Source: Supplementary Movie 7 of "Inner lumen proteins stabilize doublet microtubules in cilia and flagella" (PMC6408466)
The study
The authors use Chlamydomonas mutants to ask what two flagellar proteins, FAP45 and FAP52, do in the doublet microtubules of the axoneme. Each doublet is a complete A-tubule with an incomplete B-tubule attached to it.

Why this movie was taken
It is one of a set comparing wild type, single mutants and the double mutant after local damage. This one shows the fap45 mutant, which lacks FAP45. Axonemes were stripped of membrane, frayed with ATP and laid on mica in buffer at room temperature. High-speed atomic force microscopy taps the surface with a tip about 1–2 nm wide; there is no fluorescent marker, and the orange scale shows height (brighter is higher). At time 0 the tip was pushed harder at one spot to make a small hole in the B-tubule, then normal imaging resumed. Single panel; printed clock from -1 s to 65 s, about 1 frame per second. Scale bar 100 nm.

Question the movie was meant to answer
What happens to the doublet microtubule of this mutant, at and away from the damaged spot, over the following minute?

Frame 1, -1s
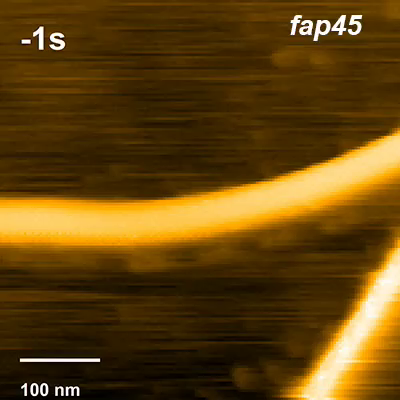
The system is a doublet microtubule from a Chlamydomonas flagellum, freed from its axoneme and lying on mica. Its A-tubule is a closed cylinder of 13 protofilaments, and its B-tubule is an arc of about 10 that uses the A-tubule wall to complete its lumen. In the cell, nine such doublets carry dyneins that slide neighbours past each other, so the tubulin lattice must survive repeated bending. From other work, FAP45 and FAP52 sit inside the B-tubule lumen, bound to its inner wall, where they could brace protofilaments. This doublet has no FAP45 but should keep FAP52. Knocking out a few B-tubule subunits will test whether the remaining lattice holds, loses tubulin around the hole, or comes apart further along.

One second before the damage, the doublet is intact: its height is nearly even along its length, with no gap or notch. It is about 55 nm across, somewhat more than the real width because the tip broadens edges. It curves smoothly without a break, so losing FAP45 alone does not prevent a continuous doublet from forming or surviving preparation. A second, taller filament nearby is probably another axonemal fragment, perhaps a doublet lying on a different face. Individual protofilaments are not resolved, so small pre-existing defects cannot be excluded.

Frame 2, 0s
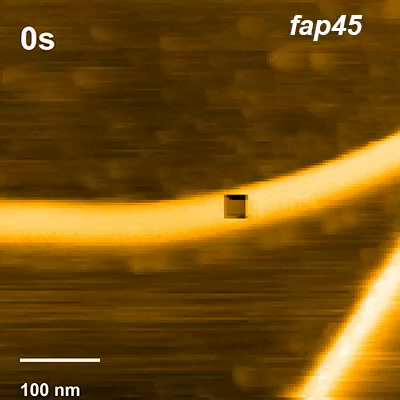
The B-tubule lattice is being loaded locally past what it normally bears: the tip presses hard on one patch of the doublet, about 29 nm on a side. At roughly 8 nm per tubulin dimer and 5 nm per protofilament, that covers three to four dimers along the axis and perhaps five or six protofilaments across, so many lateral and longitudinal tubulin contacts are probably being broken at once.

The patch's straight, square edges trace the area where force was raised, not a natural fracture line. Its low height may combine lost tubulin with wall pushed down only while the tip presses, so the true hole must be judged once gentle imaging resumes.

Outside the patch, the doublet keeps its height, width and curve right up to the edges, with no crack or split running along it. Even without FAP45, the neighbouring lattice does not visibly come apart at the moment of injury.

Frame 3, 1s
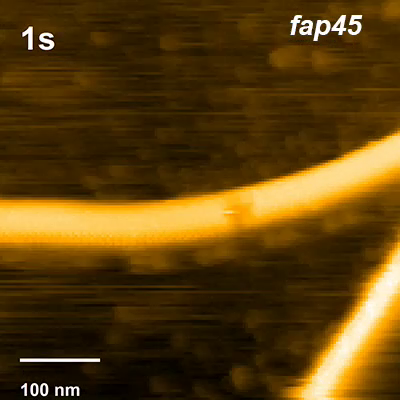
With the tip tapping gently again, the B-tubule shows a real wound, but a shallow one. The doublet is lowered over roughly 30 nm of its length, most clearly on the flank away from the bend's inner side, and still stands well above the mica. Some B-tubule wall has therefore probably been lost or caved in, while material beneath, perhaps the A-tubule or remaining B-tubule wall, still bridges the gap. Much of the depth at 0 s came from pressing, since the inner-bend side of the patch is now only slightly low.

The depression reaches slightly past the pressed square, toward the flank and along the axis, so a few neighbouring subunits may have gone too, though drift could explain a shift this small. A tiny tall point at one rim may be a lifted protofilament end or loose tubulin, or just a tip jump.

Beyond the wound, the lattice keeps its height and curve, so one second without FAP45 brings no visible spreading collapse.

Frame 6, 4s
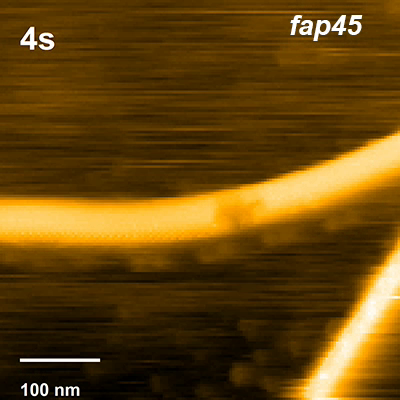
The B-tubule is now losing wall outward from the wound. The lowered stretch lengthens along the axis over each successive second, from about 33 nm to about 54 nm. One rim retreats by roughly 11-16 nm and the other by roughly 8-11 nm, or one to two tubulin dimers each. Growth in both directions argues against drift and supports the earlier suspicion that neighbouring subunits were being lost.

The hole leaves dimers at its rims without some of their longitudinal and lateral partners. They probably detach one or a few at a time, with little or no free tubulin to replace them, although the tapping tip could help dislodge them. The rims have become ragged, as expected if protofilaments shorten unequally. At the rim that loses less, the highest wall falls back first and leaves a slightly lower strip toward the inner bend that still reaches into the gap. The tall point at the rim has gone, consistent with a loose piece leaving or a tip jump.

The floor still stands above the mica, probably because the A-tubule remains beneath. Away from the wound the doublet keeps its height and curve, so the loss is confined to the exposed ends.

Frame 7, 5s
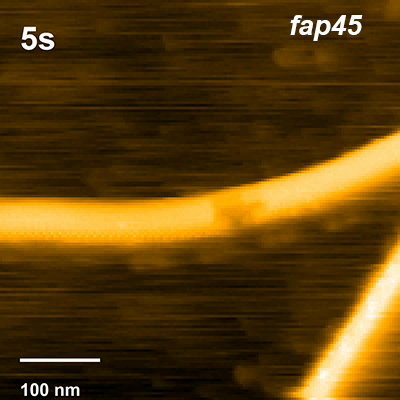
The B-tubule is still losing a little wall: over this second the wound lengthens by roughly 3-8 nm, depending on which protofilaments are followed, to just over 60 nm at its widest. That is no faster than in the seconds before, and neither rim moves by more than about one dimer, so loss may be slowing but has not clearly stopped.

The clearest other difference is on the outer-bend flank, where the doublet's edge looks slightly more notched. A few more lateral neighbours may have left there, or a weakened wall may be sagging, and one frame cannot tell these apart. Toward the inner bend, a tongue of wall, higher than the gap floor but a step lower than the arm behind it, now projects clearly from one rim into the gap. It probably consists of protofilaments that still hold lateral contacts while those beside or above them have gone. It could also be a loosened end being moved by the tip; regrowth is unlikely with so little free tubulin.

The floor still bridges the gap, and both arms keep their height and curve, so without FAP45 the damage remains local at 5 s.

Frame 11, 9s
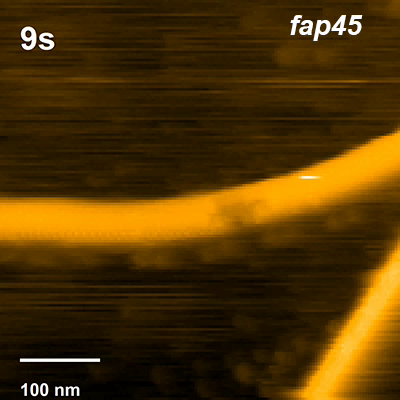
The B-tubule is now holding its wound nearly unchanged: after the small growth up to 5 s, tubulin loss pauses for most of the next four seconds. Both rims stay within about a dimer length of their earlier positions, and the ragged gap keeps its general shape at 60-64 nm between the highest walls. After the early retreat, the dimers left at the rims probably retain enough lateral and longitudinal contacts to come off slowly. The remaining FAP52 might help brace them, but this movie alone cannot show that. The tongue toward the inner bend keeps its end in the same place throughout the interval, which favours still-attached protofilaments over a loose end moved by the tip.

The lower apparent height at 9 s is not thinning of the lattice: the second filament dims equally, as expected if one very tall point rescaled the display. That point, on the inner-bend edge roughly 100 nm from the wound, occupies essentially one scan line, so it is probably a tip jump or briefly caught material. Both arms remain continuous, with no new opening resolved.

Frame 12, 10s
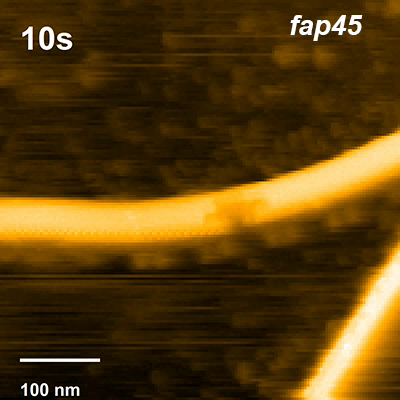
The B-tubule starts losing wall again at one rim, so the pause after 5 s ends. The outer half of that rim falls back by roughly 10 nm, a little over one dimer, from its position at 8 s; part of this is already visible at 9 s. The half toward the inner bend does not move. The rim therefore now reads clearly as a step: wall toward the inner bend reaches roughly 14 nm further into the gap than wall beside it, and a slightly lower ledge is left on the outer-bend flank. This fits protofilaments ending at unequal lengths, with the ledge perhaps a remnant of lower wall, or partly unsupported wall that sags. The opposite rim stays within a few nanometres of its earlier position, which argues against drift.

The very tall point has vanished without leaving a gap, and both filaments regained apparent height together, supporting a brief tip event rather than lattice change. Both arms stay continuous, so lacking FAP45 has not yet produced visible damage away from the hole.

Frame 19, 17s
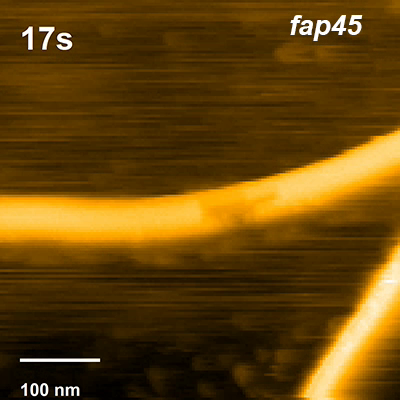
The B-tubule keeps losing wall along its axis, now at both rims. At the stepped rim, the wall reaching into the gap toward the inner bend gives way mainly between 12 and 14 s. It falls back about 18 nm, two dimers, by 16 s, which brings it level with the wall beside it. Those protofilaments had outlasted their neighbours and probably lost lateral support as well, so a short piece could detach at once, perhaps helped by the tip. The low ledge beside them also shortens by about one dimer near 11 s.

At the opposite rim, the highest wall retreats by roughly 12-17 nm between 13 and 17 s. It leaves two lower strips reaching into the gap, one toward the inner bend and one on the outer-bend flank, with an oblique groove between them. The ends of these strips do not move, so the wall here is being stripped from the top down as well as along its length: some protofilaments leave while lower or better supported ones hold. Noisier tracking at 17 s makes the exact outline uncertain.

Both arms remain continuous and the floor still bridges the gap, so without FAP45 the loss advances in uneven bursts at the exposed ends, with no separate opening resolved elsewhere.

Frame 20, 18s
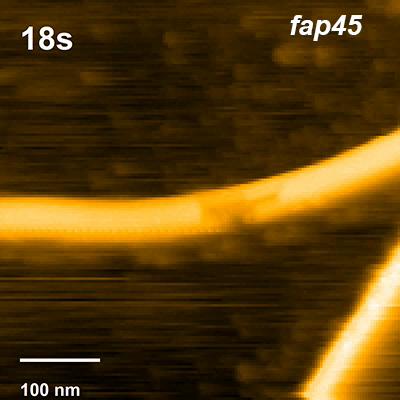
The B-tubule changes at one rim only. At the rim opposite the one that lost its step, the highest wall falls back by up to about one more dimer, continuing the retreat that began near 13 s. The other rim stays where it was, and so do the ends of the two strips in front of the retreating wall, so drift does not explain the shift.

The cleaner scan does strengthen one earlier reading: the oblique groove in the uneven rim is still there, so it was not just noisy tracking at 17 s. It separates a raised strip toward the inner bend from another on the outer-bend flank. Probably some protofilaments between and above them have gone or sagged while these hold, leaving strips with fewer lateral contacts that may be weak points for later loss.

Low lumps on the mica near the gap could include released tubulin, but similar material lies far from the doublet. The dotted line along the outer-bend flank follows one scan line, so it is not safe evidence of the tubulin repeat. Both arms remain continuous, with no separate opening.

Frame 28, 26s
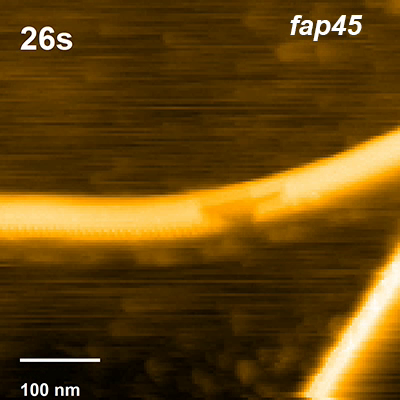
The B-tubule returns to slow loss: over eight seconds its wound keeps almost the same outline, so the burst before 17 s has not set off a continuous unzipping of protofilaments. The rim that fell back two dimers stays put. At the opposite rim, the two strips beside the oblique groove end perhaps 5 nm further back, less than one dimer and too little to count as loss. Those strips, which looked like weak points, have held, so their remaining contacts are probably stronger than the groove suggested.

On the outer-bend flank the notch stays open nearly to the level of the mica, while a continuous ridge crosses the gap toward the inner bend. This suggests that the A-tubule lies on the inner-bend side, with the B-tubule wall alone forming the notched flank.

The dotted texture along the outer-bend flank now recurs and covers more than one scan line. It might reflect an axial lattice repeat, but feedback ringing remains possible. Both arms stay continuous, with no second opening.

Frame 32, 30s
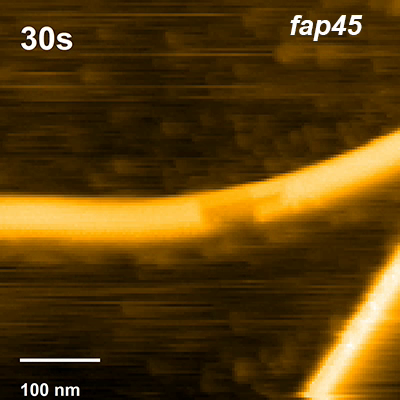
The B-tubule still keeps most of its wound stable, with one probable small loss at the outer-bend flank. There, the low ledge on the rim that fell back earlier ends roughly 10–15 nm further from the gap by 29–30 s, about one or two dimers. It wavers on the way, so a sagging ledge remains possible. This ledge probably consists of protofilaments with a free longitudinal end and few lateral neighbours, which would make them easier to shed than the higher wall beside them. That higher wall holds its position, as do the two strips and the groove at the opposite rim.

The dotted flank texture fades while the arm keeps its height, which favours feedback ringing over a resolved tubulin repeat. Lumps on the inner-bend mica come into view at recurring positions, so they are probably adsorbed material rather than newly released tubulin.

The ridge still bridges the gap, and both arms remain continuous with no second opening, so damage without FAP45 stays local at 30 s.

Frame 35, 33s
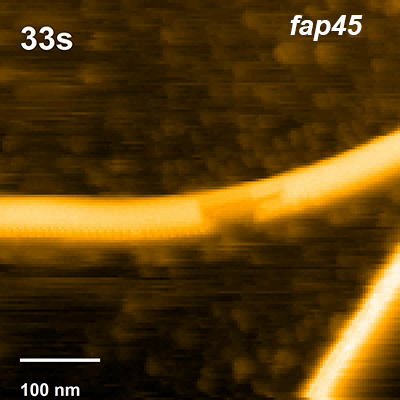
The B-tubule holds its wound through this interval, with no measurable tubulin loss. Both rims, the low ledge and the two strips beside the groove stay within about a dimer length of their 30 s positions. The ledge has not regained the length it lost, which supports shed dimers over a wall that merely sagged for a moment. The remaining end contacts are probably strong enough that detachment is rare on a scale of seconds.

The outer-bend flank of the arm beside that ledge shows its dotted texture again, strongest at 31 s, now over several adjacent scan lines and spaced about 10 nm apart. That is somewhat longer than the 8 nm tubulin dimer and close to three sampling steps of the scan. The texture could therefore still be feedback ringing or a sampling effect, and a tubulin repeat would require the distance scale to be off by nearly a fifth.

A small raised spot on this arm, about 50 nm from the rim, appears only at 31 s and leaves no gap, so it was probably loose material or a tip event. Both arms remain continuous.

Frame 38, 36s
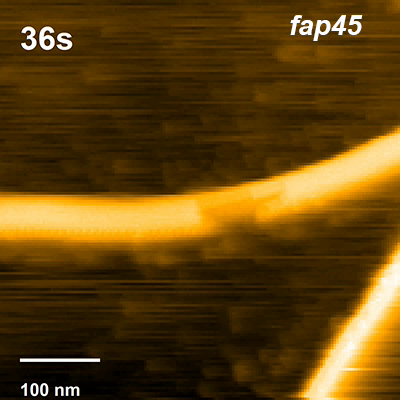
The B-tubule begins to lose the top of its outer-bend strip, so the quiet spell after the ledge shortened near 30 s ends at this one place. From 34 s the strip's tip drops by a step and stays down through 36 s, and the end of its raised part moves back by roughly 5-8 nm, about one dimer. A low remnant still reaches as far into the gap as before. A few upper protofilaments have probably shed their end dimers while wall beneath them holds; lasting sagging into the open lumen is the other possibility, and height alone cannot separate them.

Elsewhere the wound holds. The higher wall and low ledge at the other rim keep their positions, and so does the inner-bend strip, so these remaining rim dimers probably detach only rarely, despite having lost partners on their open sides and being tapped on every scan.

The ridge still bridges the gap, and both arms remain continuous, so more than half a minute without FAP45 has produced no resolved second opening.

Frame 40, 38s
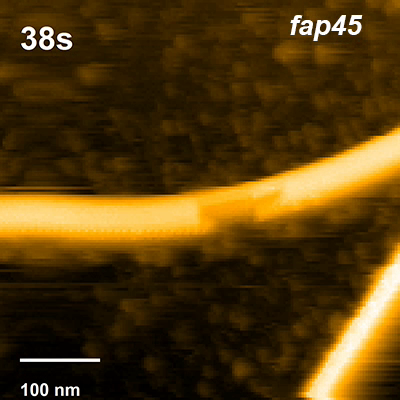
The B-tubule continues to lose the top of its outer-bend strip. The end of the strip's raised part moves back by about 11 nm in these two seconds, one to two dimers, and the part in front of it stays a step lower, so the groove beside it is less distinct. Because the lowering began near 34 s and has persisted and spread toward the arm, it is not a single-frame tracking effect. Upper protofilaments are probably leaving dimer by dimer from their free ends; progressive sagging into the open lumen is possible but would have to stop at the same lower level along the strip.

The other exposed ends do not change. The retreated rim and its low ledge stay within about a dimer length, and the inner-bend strip ends where it did.

Small lumps now appear across the mica on both sides, so those near the gap are even weaker evidence of released tubulin. Both arms remain continuous, with no second opening.

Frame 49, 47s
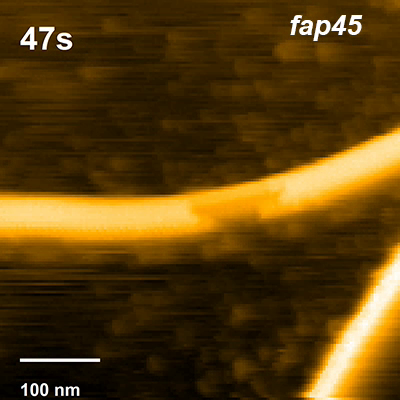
The B-tubule loses wall at three of its exposed ends. At the rim that had held since about 16 s, the corner toward the inner bend draws back between 41 and 43 s by roughly 10 nm, about one dimer, and stays back through 47 s. The square step becomes a slant, as if a few protofilaments shed a terminal dimer while those toward the low ledge kept theirs; the ledge itself does not shorten.

Across the gap, the inner-bend strip loses about 22 nm, two to three dimers, in just two scans: its end jumps back about 16 nm at 44 s and another 6 nm at 45 s, then stays put. The exposed surface lies level with the floor already seen in the gap, so the strip's wall has gone rather than sagged a little. This strip had kept its end nearly fixed since the first seconds, so a short piece may have come off almost at once, perhaps helped by tapping. Beside it, the outer-bend strip finishes lowering by about 43 s, leaving a low step that holds. Unequal contacts probably make individual protofilament ends fail at different times.

Away from these ends, both arms keep their height and continuity, with no second opening.

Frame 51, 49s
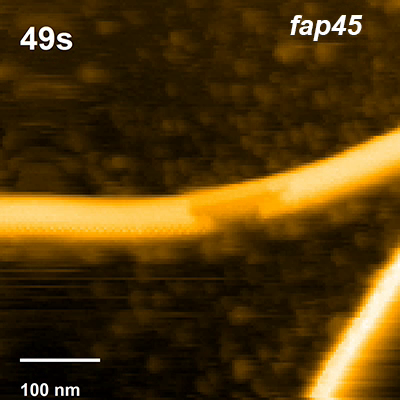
The B-tubule keeps its wound almost unchanged over these two seconds, so the losses of the low 40s have not started a run of further shedding. The rim that drew back then stays put, as does its low ledge. Across the gap, the shortened inner-bend strip and the low outer-bend step keep their ends.

The inner-bend strip has now stayed at its new length for several seconds, in noisier and cleaner scans alike, which confirms that its wall was shed near 44 s and not merely lost from view. The highest wall behind this strip sits perhaps 5 nm further back at 49 s than at 47 s, less than one dimer and too little to count as loss from one scan. The remaining protofilament ends have probably settled again on contacts that break only rarely.

The dotted flank texture also sharpens but is not seen on the oblique arm, so a scan-related origin remains possible. Both arms keep their height and continuity, with no second opening.

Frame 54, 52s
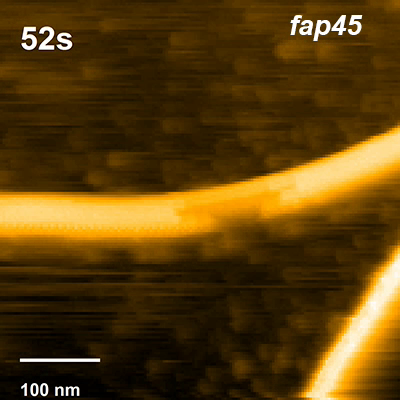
The B-tubule starts shedding tubulin again, from both rims. The higher wall at the rim that had settled in the 40s falls back by roughly 12-16 nm, one to two dimers. Most of this loss happens by 50 s; the end is then more ragged and moves by less than a dimer through 52 s, so this is another short burst. Across the gap, the highest wall behind the inner-bend strip also retreats by about 8 nm, one dimer, between 49 and 51 s, continuing the small shift seen at 49 s and exposing more of the strip. The low ledge and both strip ends stay put, which argues against drift.

Several neighbouring protofilaments probably lost their end dimers together, since each departure leaves the next with fewer lateral contacts, and tapping may have helped. The ledge's persistence weakens my 30 s idea that its protofilaments are the easiest to shed; they may rest on something, or already end at stronger contacts.

The dotted texture is still clear at 50 s, fades at 51 s and returns in the noisier 52 s scan, so noise alone does not explain its fading. Both arms stay continuous, with no second opening.

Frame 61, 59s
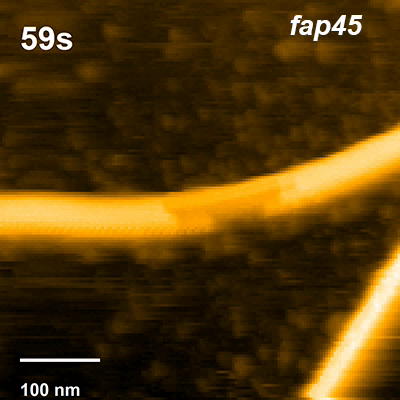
The B-tubule keeps shedding tubulin from the rim that fell back near 50 s, and now its end recedes in small steps. The higher wall holds through about 54 s, then its inner-bend corner draws back by 59 s by roughly 15-20 nm, about two dimers. Wall beside the low ledge loses about one dimer at most, so the end becomes a slant again. The inner-bend protofilaments probably fail first because their outer neighbours keep more lateral contacts, though tapping may help.

The ledge keeps its tip as wall behind it retreats, supporting the idea that it is held from below or at its flank. Across the gap, the inner-bend strip loses another 13 nm, one to two dimers, in a single step at 58 s, and the surface it uncovers again lies level with the gap floor. As near 44 s, this strip holds its length for many seconds and then loses a short piece at once.

With more wall gone, the continuous ridge bridging the gap stands out, consistent with an intact A-tubule. Both arms stay continuous: without FAP45, visible loss still proceeds only from the exposed ends.

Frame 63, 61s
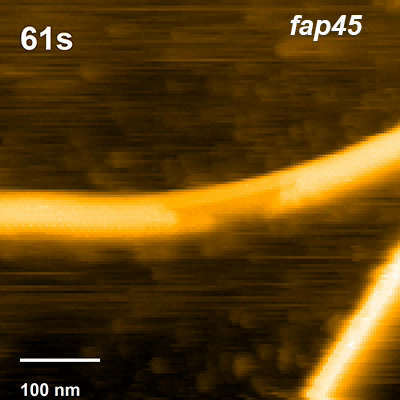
The B-tubule wound pauses again, with no measurable tubulin loss over these two seconds. The slanted end left by the latest retreat stays within about a dimer length of its 59 s position, so the small steps seen late in the 50s have not become continuous unzipping. The low ledge also keeps its length; its tip seems a few nanometres longer at 61 s, but this is less than one dimer in a noisier scan and is not regrowth.

Across the gap, the inner-bend strip stays at the shorter length it reached at 58 s, at both 60 and 61 s, which confirms that the piece was lost. The low outer-bend step holds.

The ridge, probably the A-tubule, still bridges the gap, and both arms stay continuous. A minute after injury, no second opening is resolved without FAP45.

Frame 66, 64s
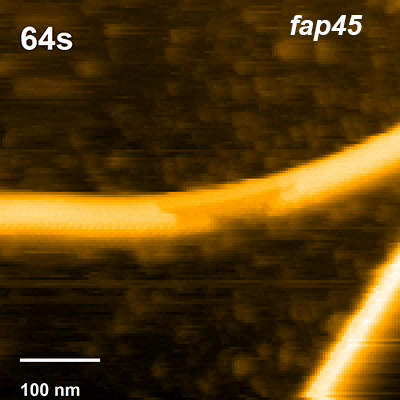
The B-tubule keeps its wound nearly unchanged for three more seconds, so the pause after the late-50s losses continues and the remaining protofilament ends probably detach only rarely. At the slanted end, the inner-bend corner may sit about 5 nm further back at 64 s and looks more stepped, but this is less than one dimer and too small to count as loss. The low ledge, the shortened inner-bend strip and the low outer-bend step across the gap hold their lengths.

The surface uncovered where the inner-bend strip broke back at 58 s keeps the same height as the older floor beside it. This fits a complete loss of the wall above a stable support better than wall that is gradually sagging, which would be expected to settle further.

The ridge, probably the A-tubule, still crosses the gap. Both arms keep their height and continuity, so visible damage without FAP45 remains confined to the wound and its rims.

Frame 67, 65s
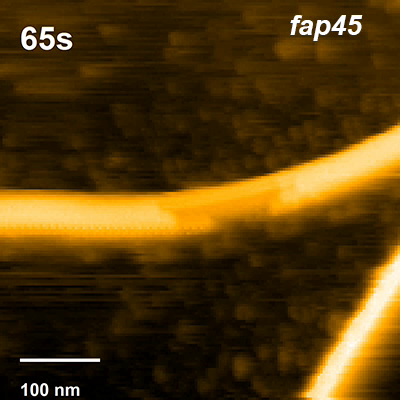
The B-tubule ends the movie holding its wound, with no measurable tubulin loss in this last second. The slanted end, the low ledge and both strips across the gap keep their positions to within a dimer length. The stepped corner of 64 s looks smoother again, so that apparent change was probably frame-to-frame variation.

Over the whole minute, the highest walls have separated from about 33 nm just after injury to roughly 135-175 nm, depending on which protofilaments are followed, while the persistent ledge and the low outer-bend step leave a narrower gap of about 60-70 nm. The loss came in bursts separated by pauses, probably as rim dimers with few partners detached singly or in small groups, perhaps helped by tapping. The ridge, probably the A-tubule, stays continuous, and no second opening is resolved in either arm. Without FAP45, the damaged B-tubule therefore erodes from its exposed ends but does not visibly come apart elsewhere; whether FAP52 limits that damage needs the other strains.

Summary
A flagellar doublet joins a complete A-tubule to an incomplete B-tubule, whose protofilaments are held by lateral and longitudinal tubulin contacts and braced by proteins in the lumen. In this fap45 mutant the doublet was continuous at -1 s. The press at 0 s left a gap of about 33 nm at 1 s, which grew to just over 60 nm by 5 s and then nearly paused to 9 s. One rim lost wall in bursts near 10 s, at 12-16 s, 41-43 s, near 50 s and through the late 50s. The opposite rim lost its highest wall at 13-18 s and again at 48-51 s, the top of its outer-bend strip from 34 to 43 s, and pieces of its inner-bend strip at 44-45 s (about 22 nm) and 58 s (about 13 nm). By 65 s the highest walls stood roughly 135-175 nm apart. Rim dimers with missing partners probably detached singly or in small groups, with little free tubulin to replace them. A ridge, probably the A-tubule, bridged the gap throughout.

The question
At the damaged spot, the B-tubule loses wall from both exposed rims, so the hole lengthens several-fold in a minute; 9, 30, 49 and 65 s show this. Away from the hole, both arms keep their height and continuity, with no second opening in any frame, and the A-tubule probably survives. The movie answers clearly for this one doublet and this field of view. It answers only partly what losing FAP45 does. In the companion movies, again one doublet each with its own pressed patch, the gap reaches roughly 80 nm in wild type and 50 nm in fap52 after a minute, while in the double mutant both rims run back almost steadily and the gap exceeds 350 nm within about 35 s. The fap45 doublet falls in between, but single examples cannot set the rates. Tapping may speed the loss, and missing single dimers would go unresolved.

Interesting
First, the two rims erode unequally: from 9 to 65 s one high wall retreats about 45-70 nm, the other about 15-40 nm. This could reflect plus and minus ends, or the fast-scan direction. Confidence is high for the difference here, low for the cause; test with polarity-marked doublets and reversed scanning.

Second, loss pauses between bursts of one to three dimers, and the inner-bend strip holds one end for over 40 s before losing a piece at once. Pauses could mark sites held by FAP52 or other lumen proteins; in Chlamydomonas and Tetrahymena doublets, FAP45 contacts FAP52 once every 48 nm [PMC6994238]. They could also be chance detachment. Confidence is high for the bursts, low for the cause; test whether pause positions recur at fixed spacing across many holes, with and without FAP52.

Third, wall is also lost in layers: the highest wall retreats first and leaves strips and a ledge at lower, steady heights. The low outer-bend ledge barely shortens after 30 s while the wall behind it recedes, leaving roughly 45 nm of it exposed by 65 s. These may be lower B-tubule protofilaments held by mica or lumen proteins. Confidence is high that the layers exist, low about what they are; test on other surfaces and by cryo-electron tomography of damaged doublets.

